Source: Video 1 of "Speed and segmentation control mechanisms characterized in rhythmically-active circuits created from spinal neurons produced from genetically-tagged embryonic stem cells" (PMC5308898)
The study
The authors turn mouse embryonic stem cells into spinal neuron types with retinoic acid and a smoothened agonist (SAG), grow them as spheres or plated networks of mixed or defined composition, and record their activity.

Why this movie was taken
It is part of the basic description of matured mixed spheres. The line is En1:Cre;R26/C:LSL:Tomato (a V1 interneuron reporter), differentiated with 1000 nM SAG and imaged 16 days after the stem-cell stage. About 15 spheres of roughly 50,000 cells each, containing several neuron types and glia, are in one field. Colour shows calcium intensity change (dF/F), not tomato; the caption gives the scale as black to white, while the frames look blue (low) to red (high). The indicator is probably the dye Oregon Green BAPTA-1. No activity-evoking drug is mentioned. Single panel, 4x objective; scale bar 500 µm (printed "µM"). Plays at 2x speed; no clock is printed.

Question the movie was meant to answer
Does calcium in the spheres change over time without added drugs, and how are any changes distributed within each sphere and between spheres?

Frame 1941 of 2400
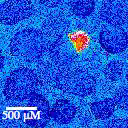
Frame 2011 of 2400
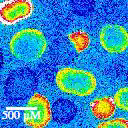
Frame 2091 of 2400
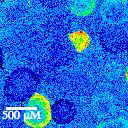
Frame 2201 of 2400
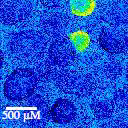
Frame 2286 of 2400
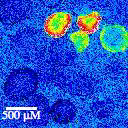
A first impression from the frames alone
Network silent for most of the movie switches on and then cycles to the end. This sphere shows no burst for about 1900 frames. It then goes off scale near 1909, holds a plateau and keeps refiring (troughs near 2117, 2149 and 2181), still high at 2396. No other sphere changes its firing pattern this way: the others make separate bursts and return to rest. Inference: the circuit may have two states, quiet and oscillatory, with a slow variable such as chloride, a potassium current or neuromodulator tone crossing a threshold. Loss of inhibition, damage or dye toxicity could also produce late continuous activity.

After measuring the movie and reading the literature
A silent sphere enters one very long burst
In a field of stem-cell-derived spinal mini-circuits that fire short calcium bursts, one sphere that had been silent for four fifths of the film fired a plateau that broke into about 18 cycles and had not finished when the film ended: most likely a much longer version of the cycle-filled bursts its neighbours also make.

What cannot be tested comes first. The film stops before the episode does, no drug or low-light control exists for it, and the two other movies show plated networks. Cause and mechanism are therefore open, and the finding is one sphere of 21 with one transition.

The event itself is real. The wedge-shaped sphere is flat until frame 1905, jumps from 0.08 to 0.92 on an approximate colour index within eight frames, holds a plateau for about 70 frames, then re-fires about every 26 frames to the end, 18 rises in all. Resting level falls before onset, the whole sphere moves together, and a reference sphere does not drift. Slow calcium overload in dying cells does not look like this.

The claim that no other sphere behaves so is too strong. Of 86 bursts in the other 20 spheres, 19 bursts in 11 spheres contain at least two internal troughs. Longer bursts contain more (rho 0.74), and in 10 of 11 bursts with three or more troughs these deepen with time, as in the wedge. The touching sphere NE88 stays silent even longer. What remains unmatched is length, at least 488 frames against 168, and number of troughs, 18 against 6.

Several measurements go against my reading. The wedge's cycles are somewhat slower than those in other bursts (median 26 against 20 frames), and its late troughs are deeper than most. Slowing across the episode is not significant (p = 0.14). Burst onsets in the other spheres cluster beyond chance (up to 11 in 100 frames, p = 0.0175), and the field is very active soon after the wedge starts, so a field-wide change in excitability is possible. I put a prolonged burst at about 65%, a second stable state at about 20% and a light, dye or field-wide effect at about 12%.

The source paper makes cycle-filled bursts unsurprising. At this SAG dose V3 excitatory cells far exceed V1 cells, and blocking glutamate abolishes bursting. Networks with inhibition blocked show repeated peaks on a plateau (Fig 7B), plated V3 cells show repeated volleys, and young spheres can be silent for minutes. In what I read and viewed, no spontaneous episode of 20 s or more is described or plotted.

The nearest published result is in rat spinal slice cultures, whose spontaneous bursts can last tens of seconds with internal oscillations, though at 3-20 Hz. Hippocampal superbursts are similar in form. What is left as new is a single long example in a stem-cell-derived spinal sphere. Seconds assume 20 frames per second.

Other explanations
1. Two-state circuit crossing a slow threshold (quiet to continuous oscillation): about 20%. For: long silence, abrupt onset, no end, no significant slowing, cycles longer and deeper than those inside other bursts. Against: n = 1 transition, troughs still deepening, and the same sequence inside finite bursts of 11 of 20 other spheres. May lie on one continuum with a superburst. Chloride, potassium and neuromodulator causes are untested.

2. Light, dye or damage raising excitability, or another field-wide trigger: about 12%. For: late in the recording; burst onsets in the other spheres cluster, up to 11 in 100 frames (circular-shift p = 0.0175), with the field heavily active around 1970-2060, soon after the wedge's onset; NE88 starts late too. Against: that cluster follows the wedge's onset, no resting rise, and most other spheres keep finite bursts. Simple calcium overload of dying cells does not fit repeated synchronous falls. Milder excitability change is not excluded.

3. Coupling to touching NE88: about 3%. All 3 NE88 rises fall within 4 frames of a wedge rise, but shifted controls do as well in 8.8% (p = 0.09), and NE88 was flat during 1909-2245.

4. Artefact: <1%. No drift, no repeated frames (minimum frame difference 31); clipping affects only the plateau; the touching central sphere is quiet.

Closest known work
Nearest in print: PMC7198714 (passages read), embryonic rat spinal slice cultures. Spontaneous bursts of 100 ms to several tens of seconds with internal oscillations that usually slow towards the end; persistent sodium and CAN currents contribute. Same: spinal, spontaneous, comparable episode length, cycles inside bursts. Differs: rat slices on electrodes, 3-20 Hz against about 0.75 Hz here; slowing not significant here.

- PMC5308898 (source, opened): same cells; cycle-bearing bursts and long silences, not an episode this long.
- PMC3770920 (passages): hippocampal cultures, superbursts and calcium superoscillations of 11-100 s after hyaluronidase, superbursts suppressed by CNQX. Differs in tissue and in being induced over days.
- PMC5802926 (passages): spontaneous hippocampal superbursts of 10-30 s; cites cortical superbursts with 0.25-1.25 Hz bursts, a range that includes the wedge's.
- PMC8855656 (passages): newborn mouse cord and model switching between silence, episodes and continuous rhythm; continuous period 1.45 s in dopamine plus ouabain. Differs in being drug-driven.

Left as new: one long cycling episode in a stem-cell-derived spinal sphere.

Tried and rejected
Dropped on re-check: slowing of the wedge's cycles (p = 0.14 once the missed rise at 2281 is included); my earlier 148-frame maximum for other bursts (168 when short gaps are merged); my earlier rise-interval comparison (median 40, n = 21, loose detector), replaced by trough intervals (median 20, n = 44). Not established: NE88 phase-locking (p = 0.09).

Rejected: small regular cycles before 1900; rising rest level; drift; repeated frames; light bleed as the source of the cycles; sub-regions alternating. A spectral period was unstable (35 late, 55 early), so event intervals were used. One of 11 testable other bursts (SWbig 669) has troughs that get shallower, against the shared-pattern reading.

